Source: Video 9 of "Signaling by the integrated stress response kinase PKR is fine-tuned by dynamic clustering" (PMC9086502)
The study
PKR is a stress sensor kinase that detects double-stranded RNA and phosphorylates the translation factor eIF2α. The authors use live imaging of human H4 neuroglioma cells to ask how PKR behaves in the cell when it is activated. Endogenous PKR is knocked down by CRISPRi and replaced with PKR carrying the red fluorescent protein mRuby in its interdomain linker.

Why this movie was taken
To compare normal PKR with a double mutant, S462A/G466L. These two kinase-domain residues had been reported to stabilise front-to-front contacts between PKR kinase domains in vitro. Left panel: cells stably expressing mRuby-PKR. Right panel: different cells stably expressing mRuby-PKR S462A/G466L. Both were transfected with 2 µg/ml poly I:C, a synthetic double-stranded RNA mimic that activates PKR. Grey level shows mRuby-PKR fluorescence, imaged by confocal microscopy. Images were taken every 5 min for 90 min; a clock is printed at the top left of each panel. Scale bar 10 µm (right panel, bottom right).

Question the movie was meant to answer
How is mRuby-PKR distributed in the cells over time after poly I:C, and does this differ between normal and mutant PKR?

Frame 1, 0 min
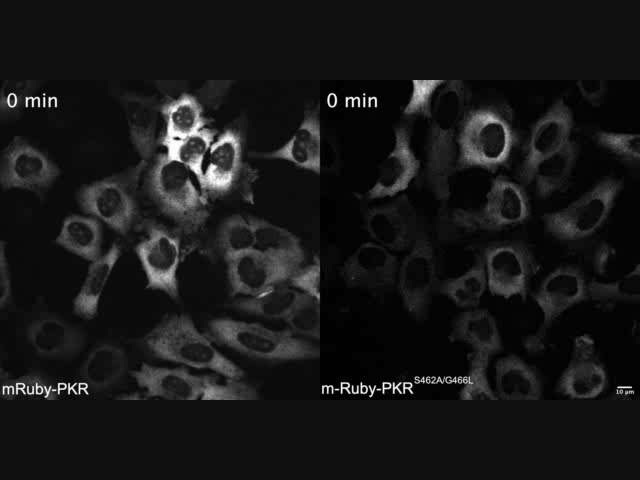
PKR sits in the cytoplasm as a latent sensor. Two N-terminal domains bind double-stranded RNA, and a flexible linker, here carrying mRuby, joins them to the kinase domain. From other work, long dsRNA brings PKR molecules together so that their kinase domains pair back to back and autophosphorylate. Active PKR then phosphorylates eIF2α, which lowers translation initiation and denies a virus the host's ribosomes. Front-to-front contacts between kinase domains may let one dimer phosphorylate another, or link dimers into larger assemblies. S462A/G466L should weaken that interface while leaving the RNA-binding domains intact, so poly I:C tests whether the contact shapes how PKR is organised in living cells.

At time zero, both versions look like dispersed, soluble protein: mRuby-PKR fills the cytoplasm fairly evenly, with no obvious assemblies. Nuclei are darker, so PKR is mostly cytoplasmic, although many normal-PKR nuclei keep a faint signal with brighter patches, possibly nucleoli. Poly I:C has probably not yet reached the cytosol in effective amounts, but diffuse fluorescence cannot show whether PKR is inactive. Expression varies widely between cells, and the mutant cells are generally dimmer. That matters because self-assembly depends on concentration, so later differences must be judged between cells of similar brightness.

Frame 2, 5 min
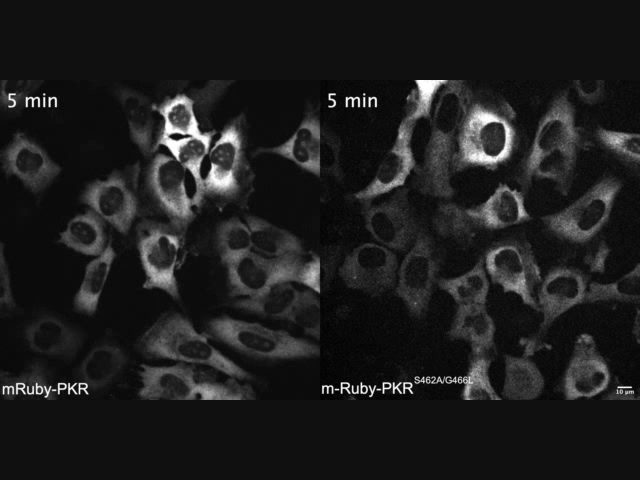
PKR remains dispersed in both populations. Neither the normal protein nor S462A/G466L has gathered into convincing new assemblies, and the one faint speck in a dim mutant cell was already there at time zero. A lag is expected, because transfected poly I:C usually enters by endocytosis and must escape into the cytosol before PKR's RNA-binding domains can reach it. Small PKR dimers on RNA would also look diffuse at this resolution, so signalling could already have begun unseen.

One mutant cell at the lower edge has changed for another reason: its nucleus was a clear dark oval at time zero, and mRuby-PKR now fills the whole cell evenly. Loss of that boundary suggests the nuclear envelope has broken down as the cell enters mitosis. PKR stays largely excluded from the other nuclei.

The mutant cells brighten together and the empty background rises with them, so this is probably display scaling; new synthesis could hardly raise PKR this much in every cell within 5 min. The earlier impression that mutant cells express less PKR is therefore less secure.

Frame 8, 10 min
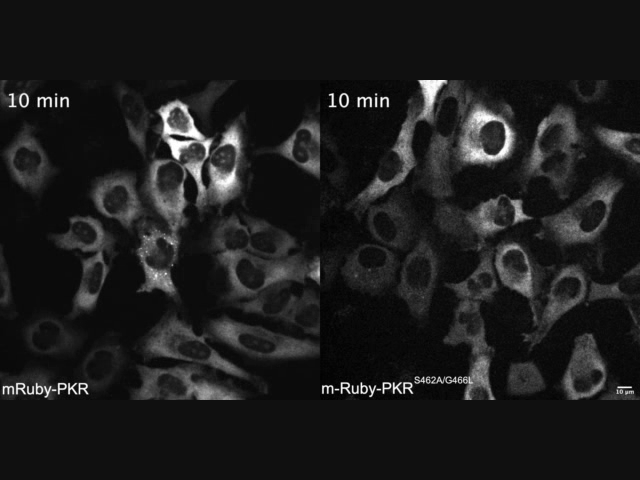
One normal-PKR cell has switched its PKR from dispersed to clustered within a single 5 min interval. Dozens of small puncta now lie throughout its cytoplasm, around the nucleus and into its lower extension, with none evident inside the nucleus. The cytoplasm between them has dimmed, so existing soluble PKR is probably being drawn into the assemblies; new synthesis would not explain that loss.

Poly I:C has probably reached this cell's cytosol, where long dsRNA could hold many PKR molecules together and kinase-domain contacts could link them further. Brighter neighbours remain diffuse, so PKR concentration alone does not set the timing. Uneven RNA delivery or escape from endosomes is the likelier trigger. Without an RNA or phospho-PKR marker, the puncta show clustering, not kinase activity.

S462A/G466L remains mostly diffuse. A few faint specks in dim mutant cells barely exceed the grain, and with only one normal cell responding, it is too early to call a difference.

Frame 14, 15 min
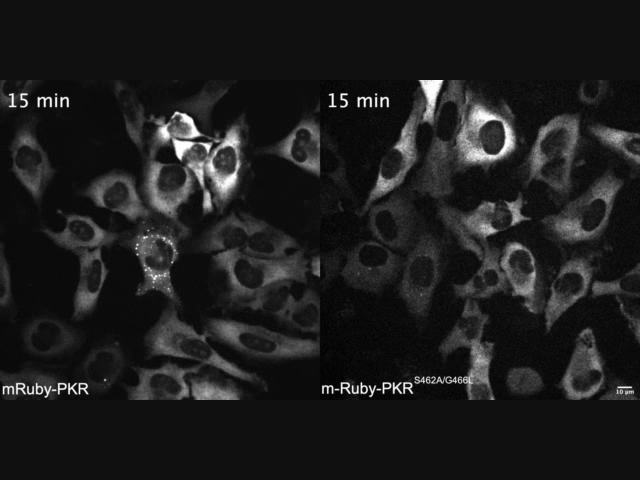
The responding normal cell keeps moving PKR from its soluble pool into assemblies: its puncta are now brighter, rounder and more distinct, while the cytoplasm between them, especially in the lower extension, has dimmed further. Continued capture of diffuse PKR onto existing assemblies would explain both changes. Small clusters may also be fusing, but they cannot be tracked individually across 5 min. The puncta still spare the nucleus, as expected if the RNA is cytoplasmic. Some also lie in the dim region above it, either a thin part of this cell or an overlapping neighbour.

A dim normal cell now shows one bright punctum near its edge, possibly the start of a second response. Most neighbours, including the brightest, remain diffuse, which again points to uneven RNA delivery.

In S462A/G466L, a few faint specks persist in two dim cells, so some may be real small clusters, but none has grown comparably. With so few normal cells responding, the mutant may simply not have met enough RNA yet.

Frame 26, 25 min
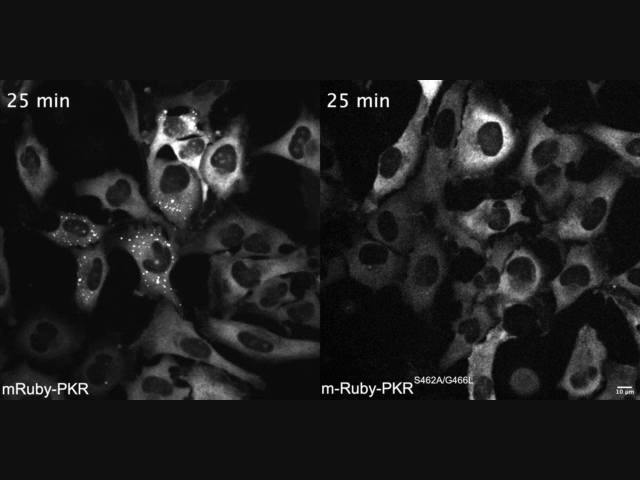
The normal-PKR response is spreading across the population: each cell starts at its own time, then assembles clusters quickly. The neighbour beside the first responder forms puncta by 20 min, and by 25 min so do the cell below it, the large cell above and one of the brightest cells. Responders now span dim to bright, so RNA delivery probably sets the timing more than PKR level does. In the large cell, puncta gather on one side of the nucleus, perhaps where RNA first escaped endosomes. In the first responder, puncta remain abundant but more widely spaced and uneven in size as the cell spreads, which would fit movement and some fusion; one small punctum now sits in the notch of its nucleus. The lone punctum in the dim cell is fainter, either shrinking or leaving the focal plane, and no others have joined it.

S462A/G466L stays diffuse even in its brightest cells; the specks remain faint or fade. With five normal responders, a real difference is more likely: RNA binding alone may not build visible clusters without front-to-front contacts. Unequal RNA uptake remains possible, and diffuse mutant PKR could still be RNA-bound.

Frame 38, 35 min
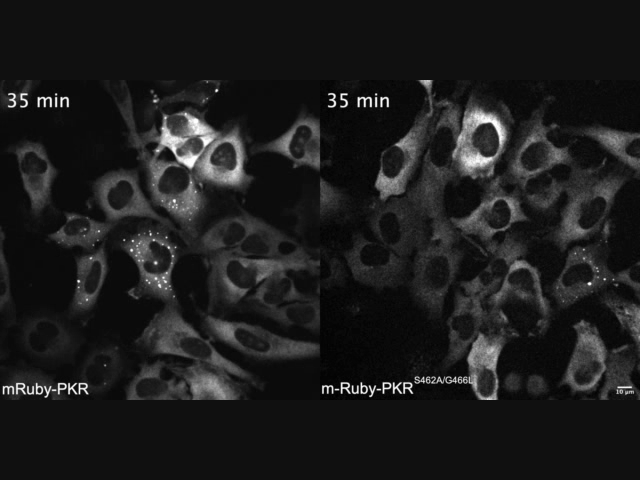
One S462A/G466L cell has now clustered its PKR, so the mutations do not abolish assembly. A cell diffuse at 25 min, apart from a spot at its border with a neighbour, filled with fine puncta by 30 min, densest on one side of the nucleus and including one large assembly, while its soluble PKR dimmed by roughly a sixth. By 35 min the puncta are sharper and well separated. This closely resembles the normal response in speed, cytoplasmic location and depletion of the diffuse pool. My suggestion at 25 min that visible clusters may require front-to-front contacts now looks wrong; multivalent binding to long RNA, or residual kinase-domain contacts, could suffice. Brighter mutant cells remain diffuse, again pointing to uneven RNA delivery.

A mutant cell at the lower edge, rounded and without a nuclear boundary, splits into two daughters between 30 and 35 min, completing mitosis with its PKR still diffuse. In another movie of this study, normal PKR forms small puncta as division ends; one dim cell at this magnification cannot show that the mutant fails to.

Among normal cells, puncta appear in a dim cell at the top edge, and a bright punctum is back in the dim cell near the lower edge, now beside its nucleus. The two smaller responders show fewer than before; fusion, disassembly or movement out of the focal plane could explain that. The first responder keeps many bright assemblies, so clustering can persist for at least 25 min.

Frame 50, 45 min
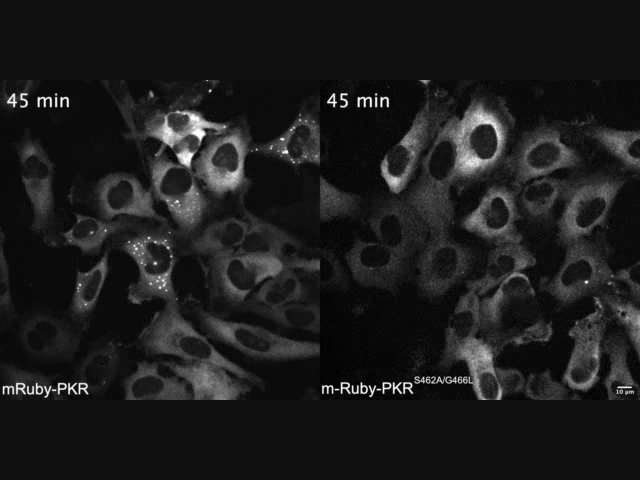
In the responding mutant cell, most small S462A/G466L-PKR clusters are lost. They fade by 40 min and are mostly gone by 45 min, 10 to 15 min after they formed, while the large assembly beside the nucleus persists and a few specks remain toward the neighbouring cell. The surrounding cytoplasm stays about as dim as when the puncta were abundant, so a return to the soluble pool is not yet visible. The small clusters could be dissolving, joining the large assembly or leaving the focal plane. If they dissolve, they may have too few RNA or kinase-domain contacts to hold PKR for long. The two daughters of the divided mutant cell are spreading, and their re-formed nuclei exclude PKR again.

Normal PKR is still being recruited elsewhere: the cell at the outer edge of the normal field is diffuse at 40 min, then carries scattered cytoplasmic puncta by 45 min. The first responder keeps bright assemblies 35 min after they appeared, so the mutant clusters may be less stable. One mutant cell cannot establish that, however, because RNA dose could differ and some normal clusters also faded. Neither persistence nor loss shows how strongly PKR is phosphorylating eIF2α.

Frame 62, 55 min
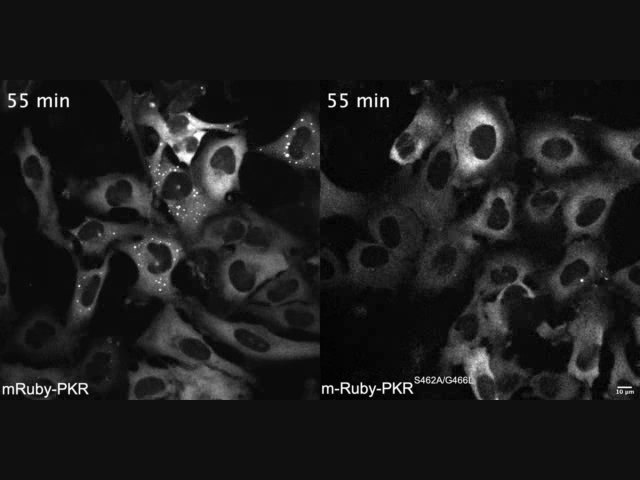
Normal-PKR clustering is now renewing in one cell while it reverses in another. The large cell above the first responder, whose puncta had faded and lay mostly on one side of its nucleus, fills with many bright ones on both sides between 50 and 55 min, as its soluble PKR dims by about a seventh. Early clusters therefore do not use up a cell's ability to respond; a second release of RNA from endosomes probably triggered this burst, although residual RNA recruiting more PKR is possible. Repeated rounds of PKR foci in one cell have also been seen after poly I:C in A549 cells (PMC9388085).

In the first responder, puncta become smaller and the cytoplasm between them brightens, suggesting PKR is returning to the soluble pool. That weakens my 45 min suggestion that mutant clusters are less stable, because normal clusters also dissolve, perhaps more slowly.

The S462A/G466L cell keeps its large perinuclear assembly within otherwise diffuse PKR, and no other mutant cell clearly joins it. Other mutant cells change shape but stay spread.

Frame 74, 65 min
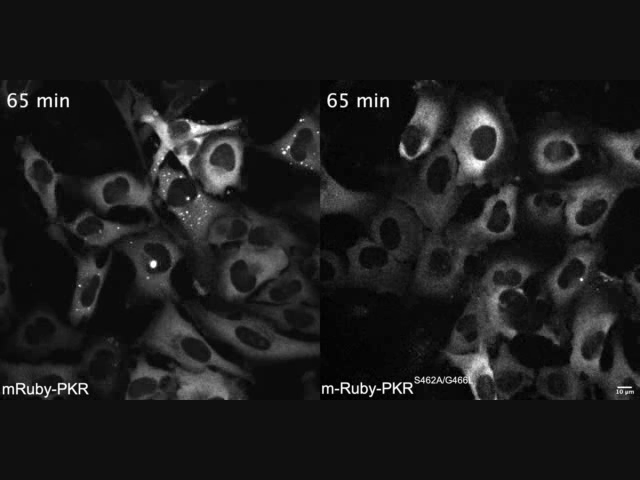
In the first responder, PKR has reorganised from many scattered clusters into one large assembly beside the nucleus. Between 55 and 60 min most of its puncta disappear as a bright body grows in the indentation of the nucleus, at the spot where a small punctum has sat since about 20 min. By 65 min the body is larger still, only a few puncta remain, and the surrounding cytoplasm has dimmed by more than a third from 55 min. That suggests PKR is being concentrated there, so my 55 min picture of clusters simply dissolving was incomplete. The small clusters may have dissolved, raising the soluble pool at 55 min, and then fed the one assembly that was already in place. Alternatively, clusters may be carried along microtubules toward the centrosome, which often lies in such a notch, and fuse there. The 5 min steps miss the transition, and the body may partly have risen into focus, though that alone would not drain the cytoplasm.

The large cell above keeps many puncta, one now brighter at its nuclear margin.

S462A/G466L shows no new clustering. Its single perinuclear assembly persists, smaller than the normal one, so a perinuclear body is not unique to normal PKR.

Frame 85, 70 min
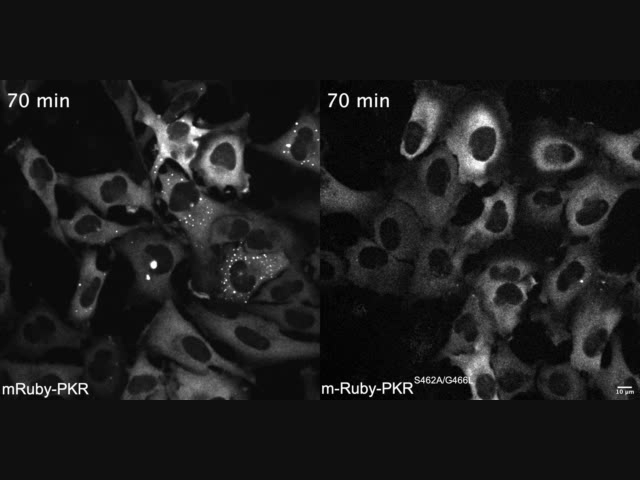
PKR switches from dispersed to clustered in another normal cell, below and beyond the large responder: diffuse at 65 min, it holds dozens of bright cytoplasmic puncta by 70 min, and the soluble PKR between them dims. So late in the movie, cells can still respond within one interval, which fits RNA reaching the cytosol at different times in different cells. The puncta scatter along the cell margins and the outer side of the nucleus, leaving the cytoplasm beside the nuclear notch relatively clear. Clusters therefore need not start at a perinuclear site; they more likely form wherever RNA is available.

In the first responder, a second bright body appears just below the perinuclear one, near a small punctum present at 65 min, while the remaining cytoplasm stays nearly free of puncta. Continued capture or fusion is likely; the main body has not obviously shrunk, so splitting is less likely.

S462A/G466L keeps its single perinuclear assembly, with no new responders.

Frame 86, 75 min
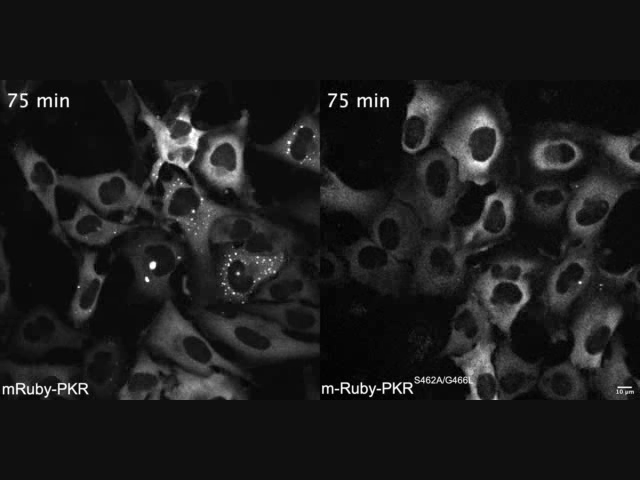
In the newest normal responder, PKR clusters are still growing: the fine puncta of 70 min have become brighter and better defined, and at least as many are visible. The cytoplasm between them has not darkened further after its sharp fall at onset. Most recruitment therefore happens within the first 5 min, after which existing clusters gain PKR or become easier to see; fusion is not needed to explain this step. The first responder's puncta likewise brightened in the 5 min after they formed. A spot within the nuclear outline, faint at 70 min, is now bright. It could be a cluster above or below the nucleus or in its notch, or PKR inside it, and one optical plane cannot decide.

The first responder keeps its two bright perinuclear bodies separate in an otherwise nearly diffuse cytoplasm, so these late assemblies neither merge nor dissolve quickly. The large cell above also keeps its puncta.

S462A/G466L shows no new responders. Its single perinuclear assembly has now lasted about 45 min, so the mutant can sustain at least one assembly even though its small clusters were lost quickly.

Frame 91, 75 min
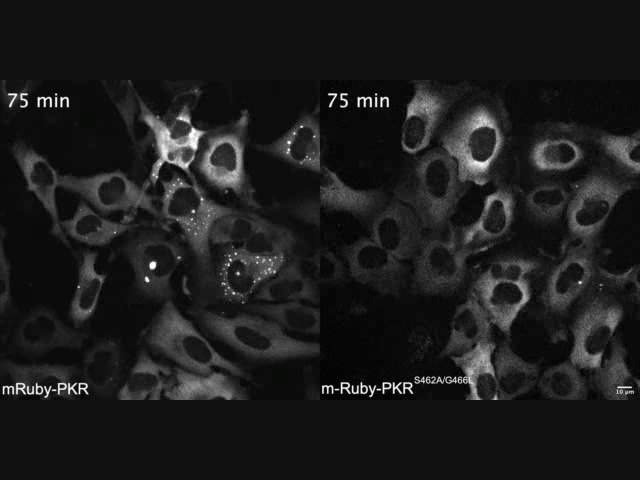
PKR has had no time to change: the clock still reads 75 min and both populations are the same time point shown again, so the unchanged assemblies say nothing new about how stable they are. My remark that the first responder's two perinuclear bodies do not merge or dissolve quickly therefore still rests on a single 5 min interval.

This one moment does show that the normal cells are out of step. The newest responder holds many separate puncta, the large cell above it has a mixture of fine and larger ones, and the first responder has two large bodies in a cytoplasm nearly free of puncta. The small neighbour of the first responder, full of puncta at 25 min, is now almost diffuse apart from a small spot at its nuclear edge. Many other cells have stayed diffuse. These could be successive stages of one process begun at different times, with the amount of PKR left beside the nucleus differing from cell to cell. In S462A/G466L, PKR is still diffuse apart from the single perinuclear assembly and a few faint specks.

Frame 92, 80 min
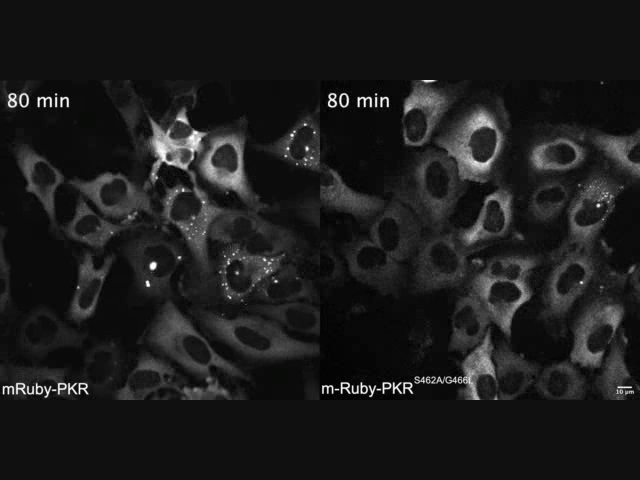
A second S462A/G466L cell has now clustered its PKR, so mutant assembly is not a one-cell exception. The cell just above the first mutant responder was diffuse at 75 min, apart from a faint spot at its nuclear margin. By 80 min it holds many fine puncta, mostly on one side of the nucleus, with one larger spot at the nuclear edge, and its cytoplasm is modestly dimmer. The late onset fits RNA reaching the cytosol locally and at different times; multivalent RNA binding, perhaps with residual kinase-domain contacts, seems sufficient for assembly. Fewer mutant than normal cells have responded, but unequal RNA delivery could explain that.

Another normal cell responds too: the dim one next to the newest responder, diffuse at 75 min, now has a bright spot at its nuclear edge and a few small puncta. The first normal responder keeps its two perinuclear bodies separate over a genuinely new 5 min, supporting slow fusion and turnover. In the newest responder, puncta remain abundant but less evenly spaced, consistent with movement and some fusion.

A bright normal cell at the lower edge, spread and without clusters at 75 min, has broken up into blebs. It is probably dying, and without visible PKR assembly beforehand.

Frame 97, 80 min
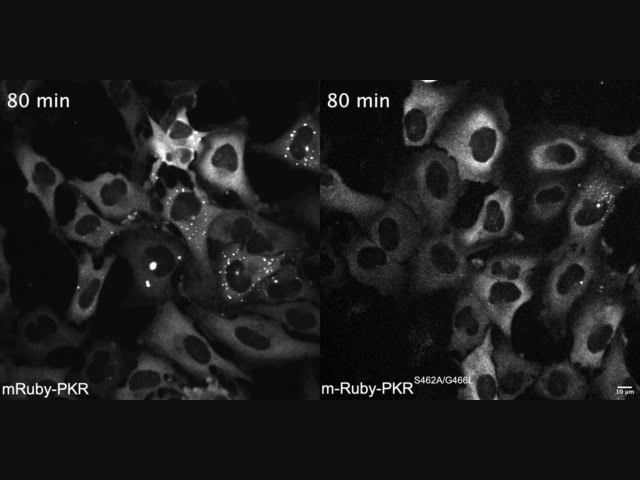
PKR's organisation did not change here: the clock still reads 80 min and the same moment is shown again, so the unmoved assemblies say nothing new about their stability. The second S462A/G466L responder is equally dim in both views, so some of its soluble PKR has probably moved into clusters, though less clearly than in the newest normal responder.

The normal cell at the outer edge, probably the one that responded by 45 min, now carries a modest number of large, well-separated puncta around its nucleus, with a bright one in the nuclear notch. It looks intermediate between the newest responder's numerous puncta and the first responder's two perinuclear bodies. That fits clusters coarsening by capture or fusion as they age, though RNA dose could also set their number and size. The cell next to the newest responder argues for the latter: its nuclear-edge spot was already prominent within 5 min of onset, so a dominant body need not be old.

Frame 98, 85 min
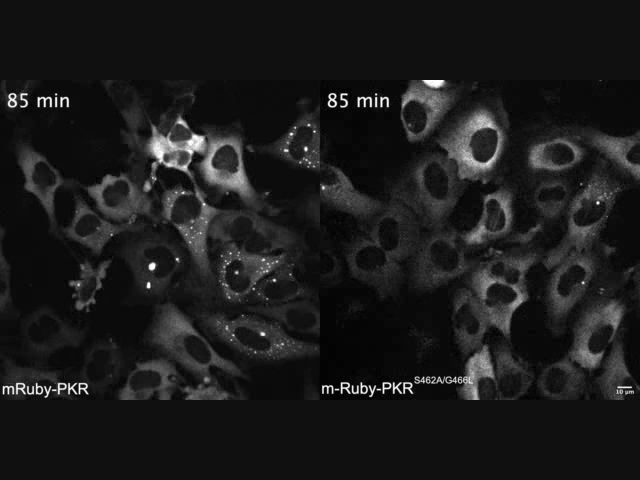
Two mutant responders now follow a similar course: small S462A/G466L-PKR clusters form quickly and then fade. In the second responder, about half of the fine puncta have faded within 5 min, with a group left on one side of the nucleus, while the bright perinuclear assembly persists. Large assemblies probably outlast small ones because they hold more RNA and PKR contacts. The repeat modestly revives the idea that mutant small clusters are less stable, although focus could hide some and normal clusters also fade. A third mutant cell, at the outer edge, shows a bright spot beside its nucleus and a few faint puncta.

Normal PKR clusters in another cell, the elongated one below the 70 min responder: diffuse at 80 min, it now holds many puncta, the brightest already beside its nucleus. A prominent perinuclear assembly can therefore form within 5 min, without slow coarsening. Uneven RNA delivery still seems to set onset.

A small normal cell that carried a few puncta has abruptly shrunk and blebbed, a second normal cell to collapse, possibly by apoptosis. PKR signalling can promote apoptosis, but poly I:C also activates other sensors, and heavily clustered neighbours remain spread, so clustering alone does not predict this collapse.

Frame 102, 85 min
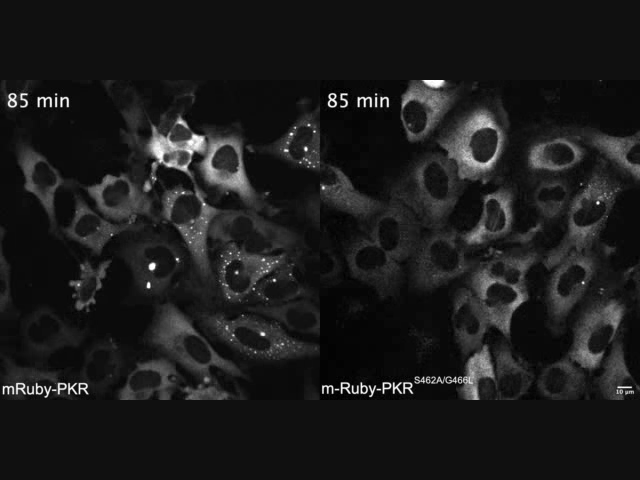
PKR has had no time to reorganise: the clock still reads 85 min and both populations are the same moment shown again. The fading of small S462A/G466L clusters in the second responder, the newest normal response and the collapse of the small normal cell therefore each still rest on a single 5 min step.

This moment does show that PKR abundance is not enough for assembly. The brightest cells of both populations keep their PKR largely diffuse, while moderately bright and dim neighbours carry clusters, so access to RNA remains the likelier limit. The two established mutant responders and the new one at the outer edge each hold one compact spot at the nuclear edge, smaller than the first normal responder's main body; less RNA or weaker kinase-domain contacts could explain that. The three latest normal responders also carry one brighter spot at or over the nuclear edge, so this position is shared by both versions and may reflect where the RNA goes, with PKR following it.

The collapsed cell still retains mRuby-PKR within its blebs, so its membrane has probably not ruptured. That fits apoptosis better than lysis, though no death marker confirms it.

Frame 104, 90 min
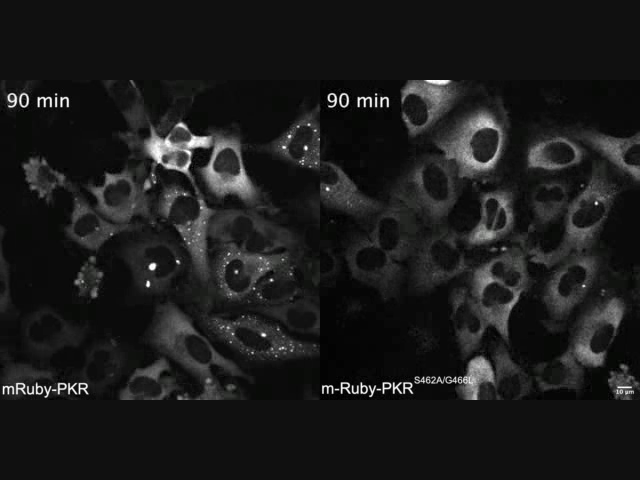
Cells are now collapsing in both populations, with no visible link to PKR clustering. A normal cell that was spread and free of clusters at 85 min has retracted and blebbed, the third normal cell to do so, and so has a mutant cell at the lower edge with no obvious clusters beforehand. The small cell that collapsed at 85 min has rounded further, its blebs still holding mRuby-PKR. Apoptosis is likely; PKR dimers too small to see, other dsRNA sensors or transfection toxicity could each drive it.

Normal PKR stays assembled: the newest responder's puncta are brighter, with little further loss from the cytoplasm between them, and the first responder's two bodies remain separate. In S462A/G466L, the second responder loses most of its remaining fine puncta but keeps its perinuclear assembly, strengthening the case for dispersal. The third mutant responder, at the outer edge, keeps its bright spot beside the nucleus and gains clearer small puncta.

By the end, both versions cluster, so intact front-to-front contacts are not strictly required. Too few mutant cells respond to compare frequency or stability, and kinase activity remains unmeasured.

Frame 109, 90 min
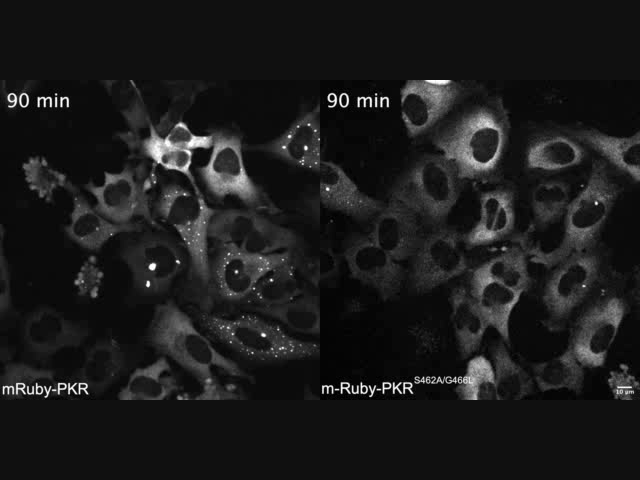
PKR has had no time to reorganise: the clock still reads 90 min and both populations are the same moment shown again, so the two latest cell collapses and the late loss of mutant puncta still each rest on a single 5 min step.

This end state does show that assembly need not consume the soluble pool. The large normal cell above the first responder holds many puncta within still-bright cytoplasm, whereas the first responder keeps little diffuse PKR around its two large bodies and a smaller one across the nucleus. RNA dose and cluster age probably set that balance. In S462A/G466L, the outer-edge cell has one bright spot beside its nucleus, now held for 5 min, and scattered fine ones, so three mutant cells have responded in this field. The mutant therefore retains the ability to cluster, but whether its clusters signal as well as normal ones cannot be read from mRuby.

